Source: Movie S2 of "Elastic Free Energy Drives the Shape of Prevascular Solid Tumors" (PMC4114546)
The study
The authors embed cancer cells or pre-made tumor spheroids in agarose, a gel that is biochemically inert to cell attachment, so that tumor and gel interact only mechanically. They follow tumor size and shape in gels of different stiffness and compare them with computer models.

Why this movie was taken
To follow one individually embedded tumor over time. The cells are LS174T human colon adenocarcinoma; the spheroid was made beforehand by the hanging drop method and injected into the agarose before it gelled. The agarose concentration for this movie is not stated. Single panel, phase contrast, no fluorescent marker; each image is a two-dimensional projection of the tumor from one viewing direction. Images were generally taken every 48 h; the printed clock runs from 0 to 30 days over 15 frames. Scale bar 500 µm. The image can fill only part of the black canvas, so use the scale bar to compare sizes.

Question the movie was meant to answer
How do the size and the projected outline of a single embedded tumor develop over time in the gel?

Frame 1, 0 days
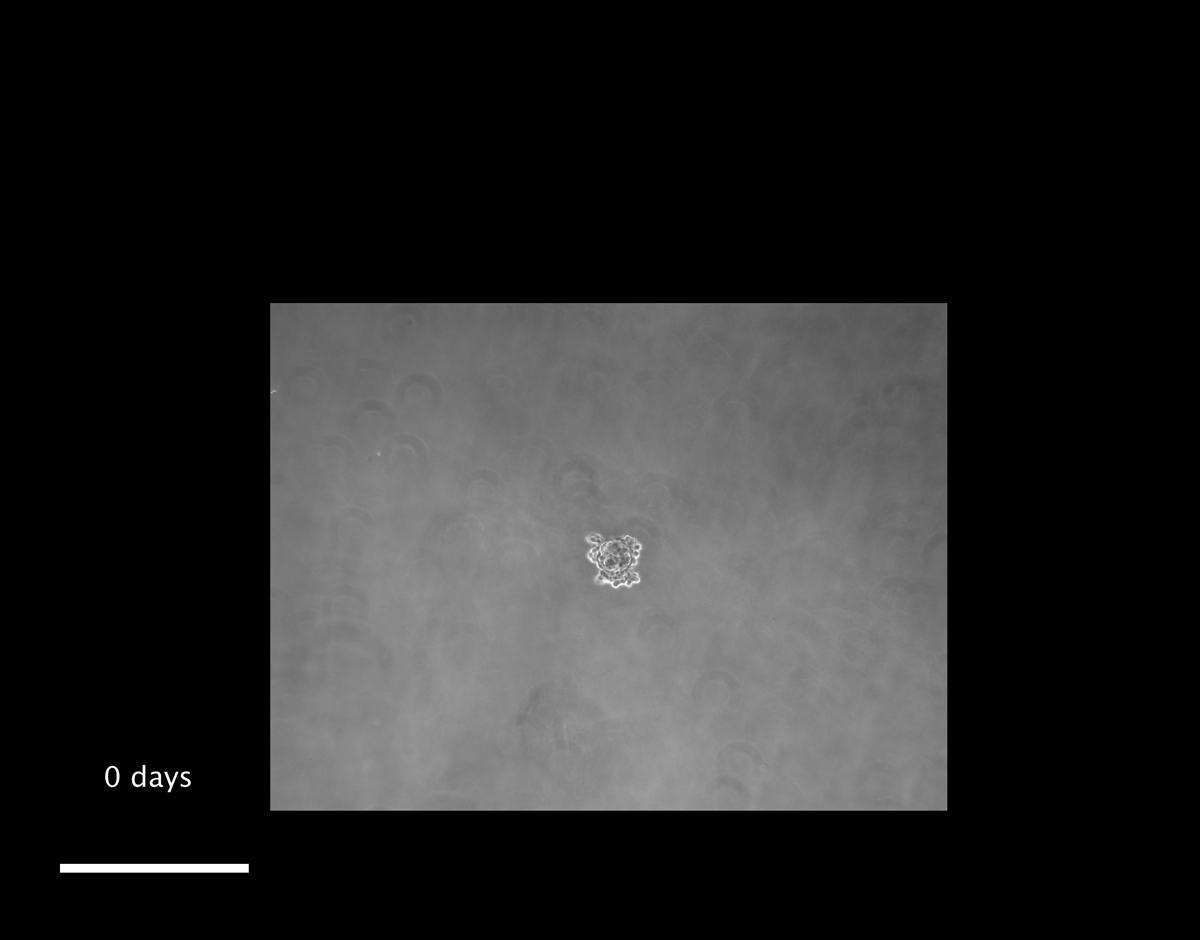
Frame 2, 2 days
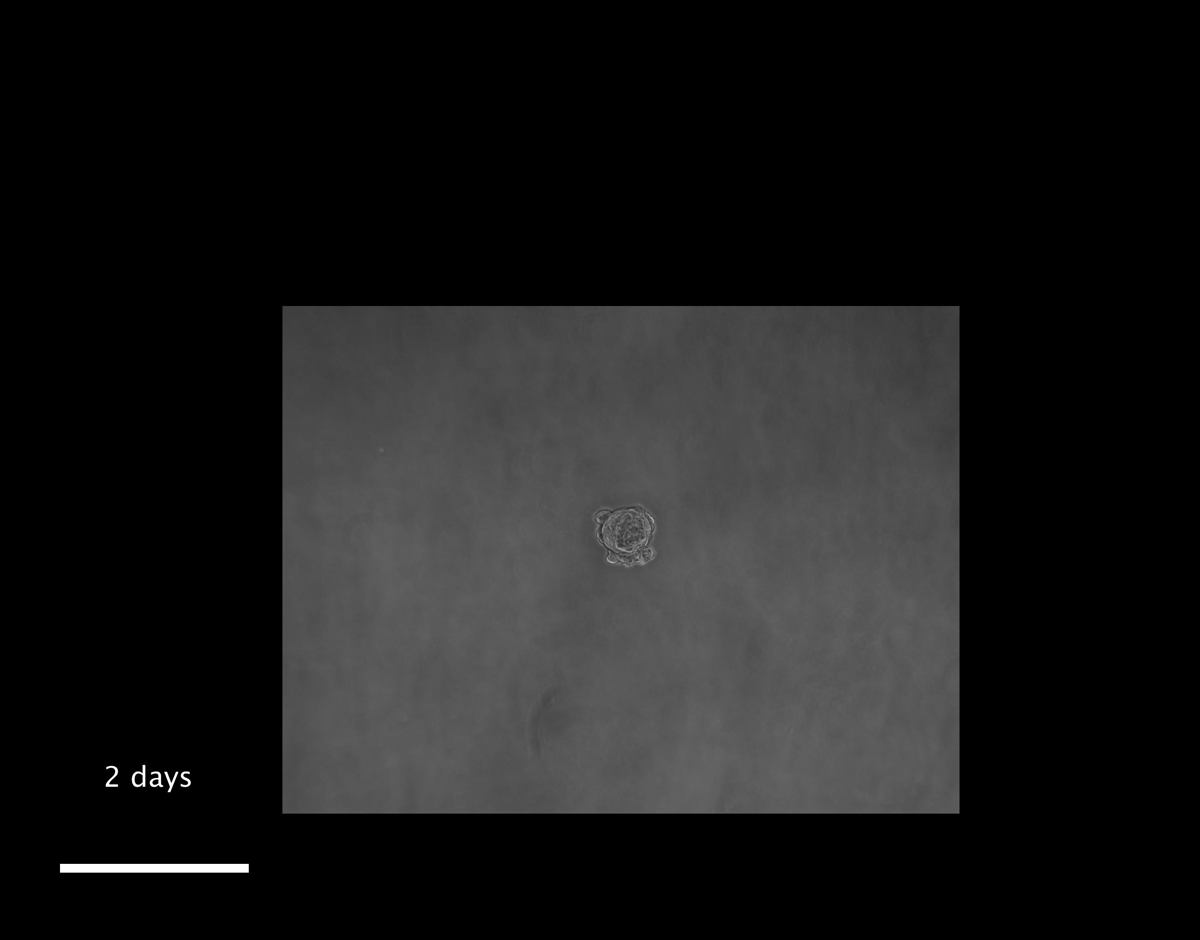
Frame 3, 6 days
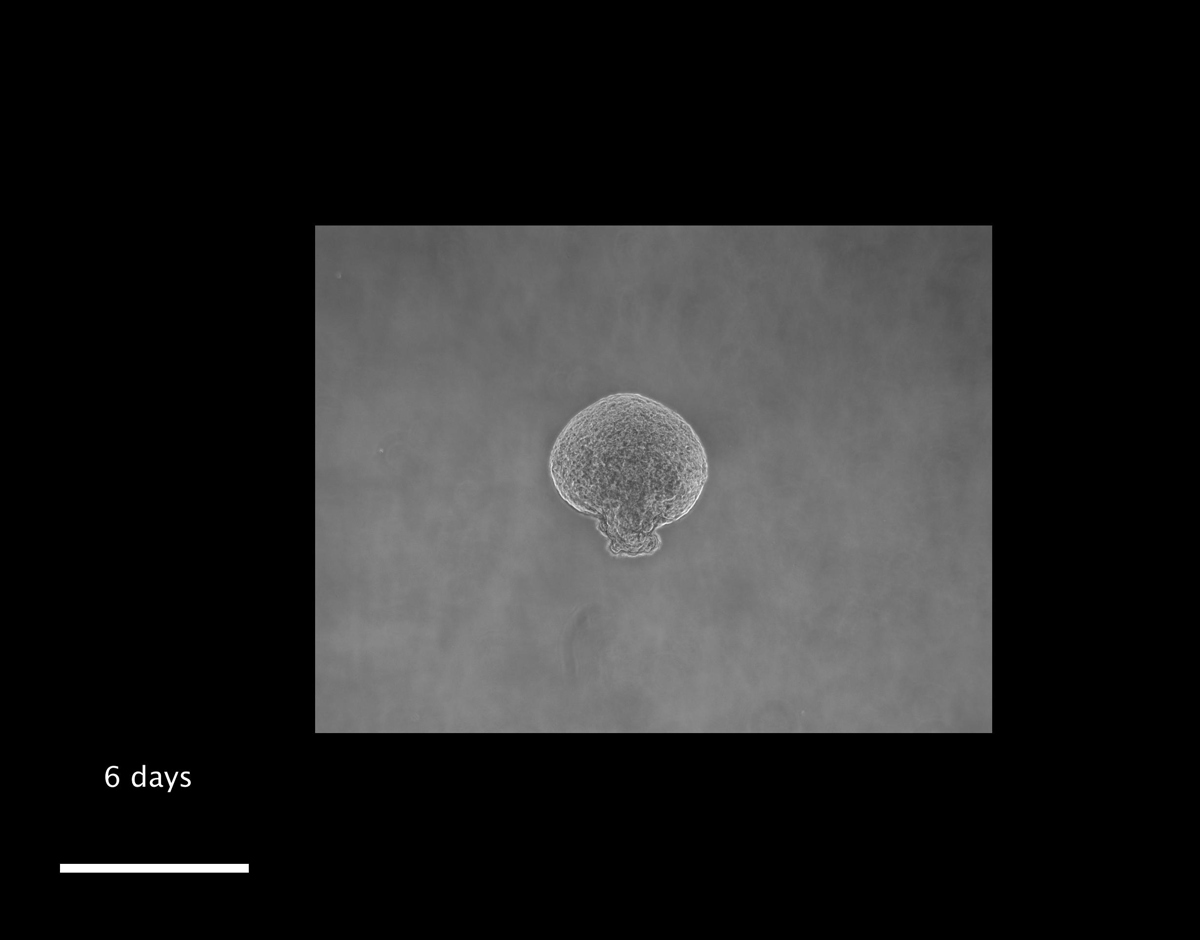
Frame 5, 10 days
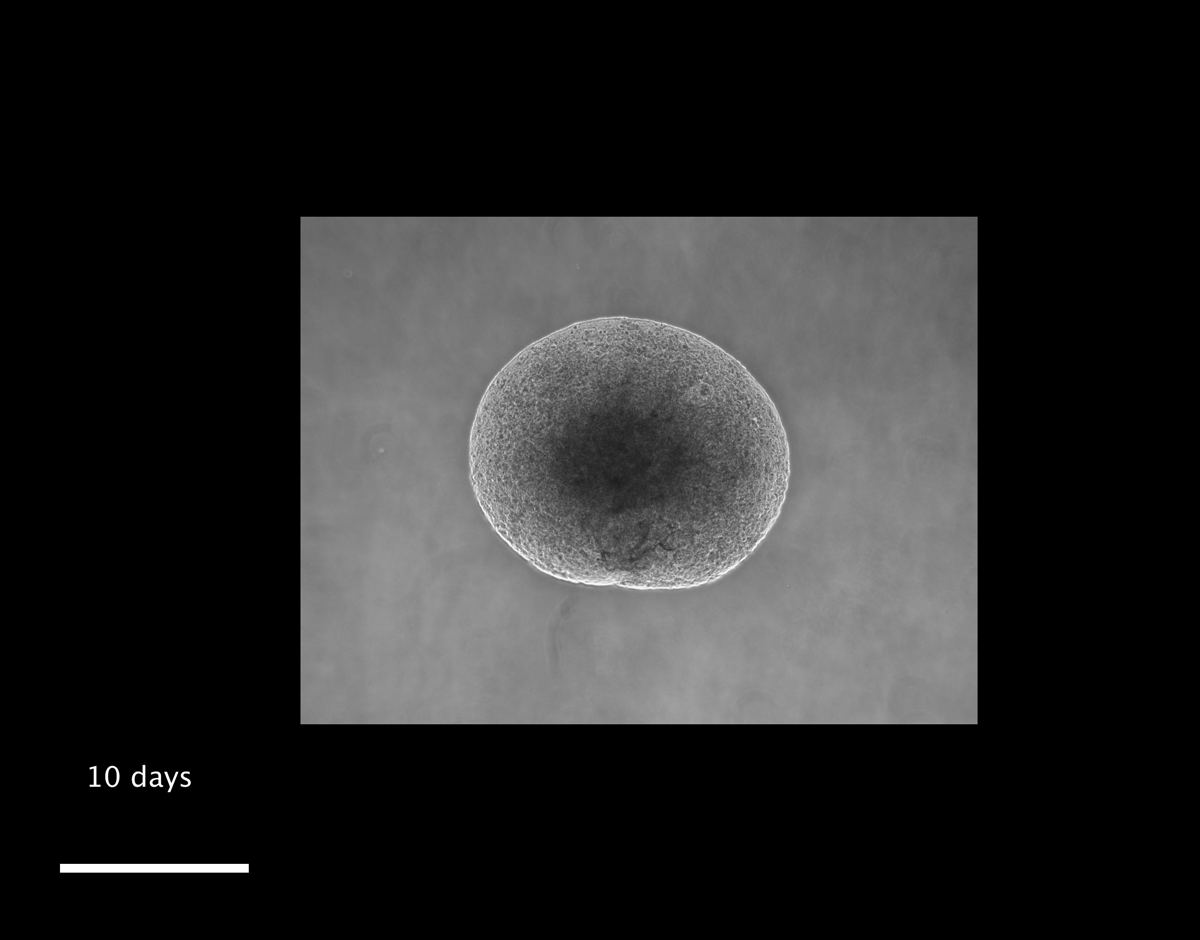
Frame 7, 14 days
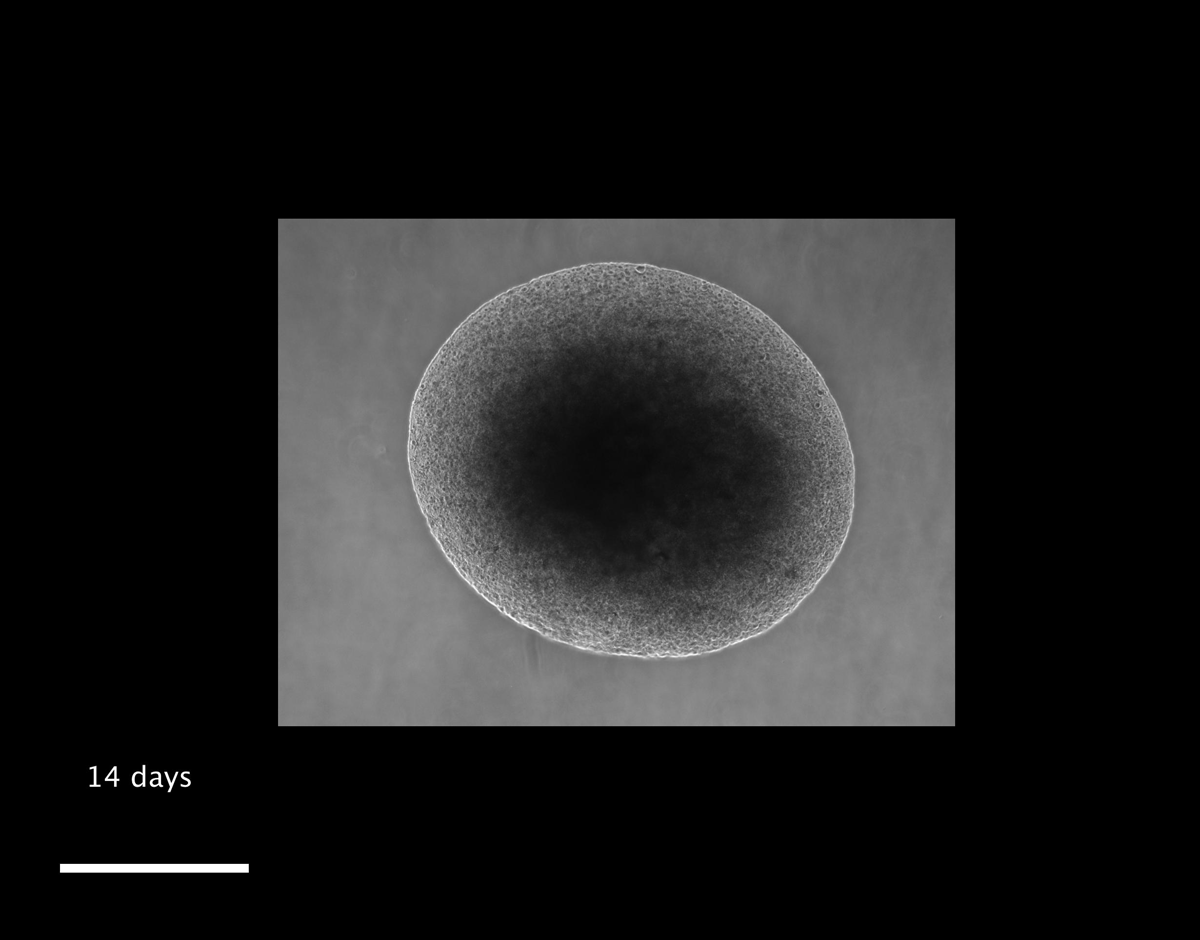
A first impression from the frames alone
Growth escapes on one side through a neck while the original site stays about 150 µm wide. Between days 2 and 6 a smooth body bulges out on one side, leaving a lobed stub at the original site. Through day 8 the stub does not widen while the body about doubles in projected area. Cells in the two places share the same medium and almost the same age, so the contrast suggests that a local gel weakness sets where growth becomes expansion. It resembles a threshold event: confined filling, then yield of the gel. The missing day 4 image hides whether the escape was sudden.

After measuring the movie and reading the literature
Tumor bulges from one side of its cavity
In one filmed tumor, and less clearly in a second, growth in the gel was lopsided: the lower edge of the starting site kept its lobed outline while nearly all new tumor appeared on one side, perhaps because the gel opened there.

The key test, seeing the gel open, cannot be done here: day 4 is missing, the gel carries no marker and no crack edge is visible. What can be measured is shape, in two followed tumors.

In S2 the tumor is a compact ball with loose cells at day 0 and a disc about 175 µm across with a lobed shelf below at day 2. By day 6 a smooth body 434 µm wide stands above this site. The lower edge has changed little: 135-146 µm wide on day 2, 151-153 on day 6 and 153-164 on day 8. Its day-2 outline fits the day-6 one within 3.7 µm, while arcs from the other sides miss by 7.5-9.9 µm; arcs reaching further up the site no longer fit. Total projected area doubles between days 6 and 8. The observation is right, with two corrections: the lobes predate the escape, and the stub is only the lower part of the site. The body then overtakes it, and a crease inside the body may be its imprint.

S1 repeats this in part. By eye it grows mainly to the upper left, leaves a cap at the lower right and becomes a pointed lens, but its outline test is weak on day 8 and fails on day 10. So one-sided growth is 2 of 2, retained outline 1 of 2.

The likeliest reading is that the gel gave way on one side. Whether it yielded to pressure or had a flaw cannot be told. Slow growth on days 0-2 and faster growth later fits a threshold, but also recovery and compaction. A steady stub does not show that its cells stopped dividing. Against making this a general rule, very small tumors are already ellipsoidal at day 3 and four HeLa tumors show no stub.

The source paper does not describe the stub, and its supplement argues that tumors did not crack the gel. Its Figure S1 plots an early aspect-ratio peak in tumors that end round, but S2 does not show that peak on days 6 or 8, so I make no link.

The kind of event is known: Cheng and colleagues reported cracks in agarose around spheroids, and Nishi and colleagues reported sudden protrusions from colorectal spheroids in stiff agarose. Only the partly retained, later engulfed outline was not found in print, in one tumor. Hourly imaging in bead-labeled agarose would decide.

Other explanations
1) Larger flaw present before growth (injection track, gelation crack) that cells merely enter: about 20%. FOR: cracks straight after gelation are reported. AGAINST: none visible beside the tumor on d0-2, though a closed one could be invisible. Not separable from yield here. 2) Passive fringe: loose, slow or dying outer cells left behind as the core grows away: about 15%. FOR: fringe present on d0/d2; only the lower arc is kept. AGAINST: the kept +-90 deg arc includes part of the core outline, and one-sided growth still needs a cause. Division in the stub, with cells pushed into the body, is not excluded. 3) Uniform expansion then constriction: under 5%; the stub matches an outline that existed on d2. 4) Scale, focus or wrong tumor: under 5%; constant bar and panel size, matching lobes.

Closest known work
PMC9266885 (Nishi 2022; passages opened) is nearest: DLD-1 colorectal spheroids in 1-2% agarose grow concentrically to 48 h, then a protrusion forms within about 1 h; not in 0.5-0.75%. Differs: ends at 72 h; read as a phenotypic transition. PMC2645686 (Cheng 2009; passages opened): planar cracks in agarose from spheroid growth, with oblate spheroids inside; no escape time course in the passages read. PMC11538219 (2024; passages opened): discoid macrophage spheroids, crack proposed and modeled but not observed. PMC4114546 (source; opened): denies growth-induced cracks. PMC7101206 (abstract only): cavity expansion by distributed damage without a crack tip. Left as new: only the partly retained starting outline that is later engulfed, in one tumor.

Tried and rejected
Gel registration by background marks failed: streak is camera-fixed. One segmentation run stopped at frame 8; one S1 run failed on scale-bar position and was redone. Arcs of +-120 and +-150 deg fit poorly (12-29 µm). S1 d10 arc fit went against persistence. Crease enhancement on d14 was inconclusive. Growth-rate test for sudden escape is inconclusive (day 4 missing, thickness unknown). My earlier suggestion that S2's shape explains the Fig S1 aspect-ratio peak is withdrawn: S2's own AR is about 1.06 at d6 and 1.17 at d8.

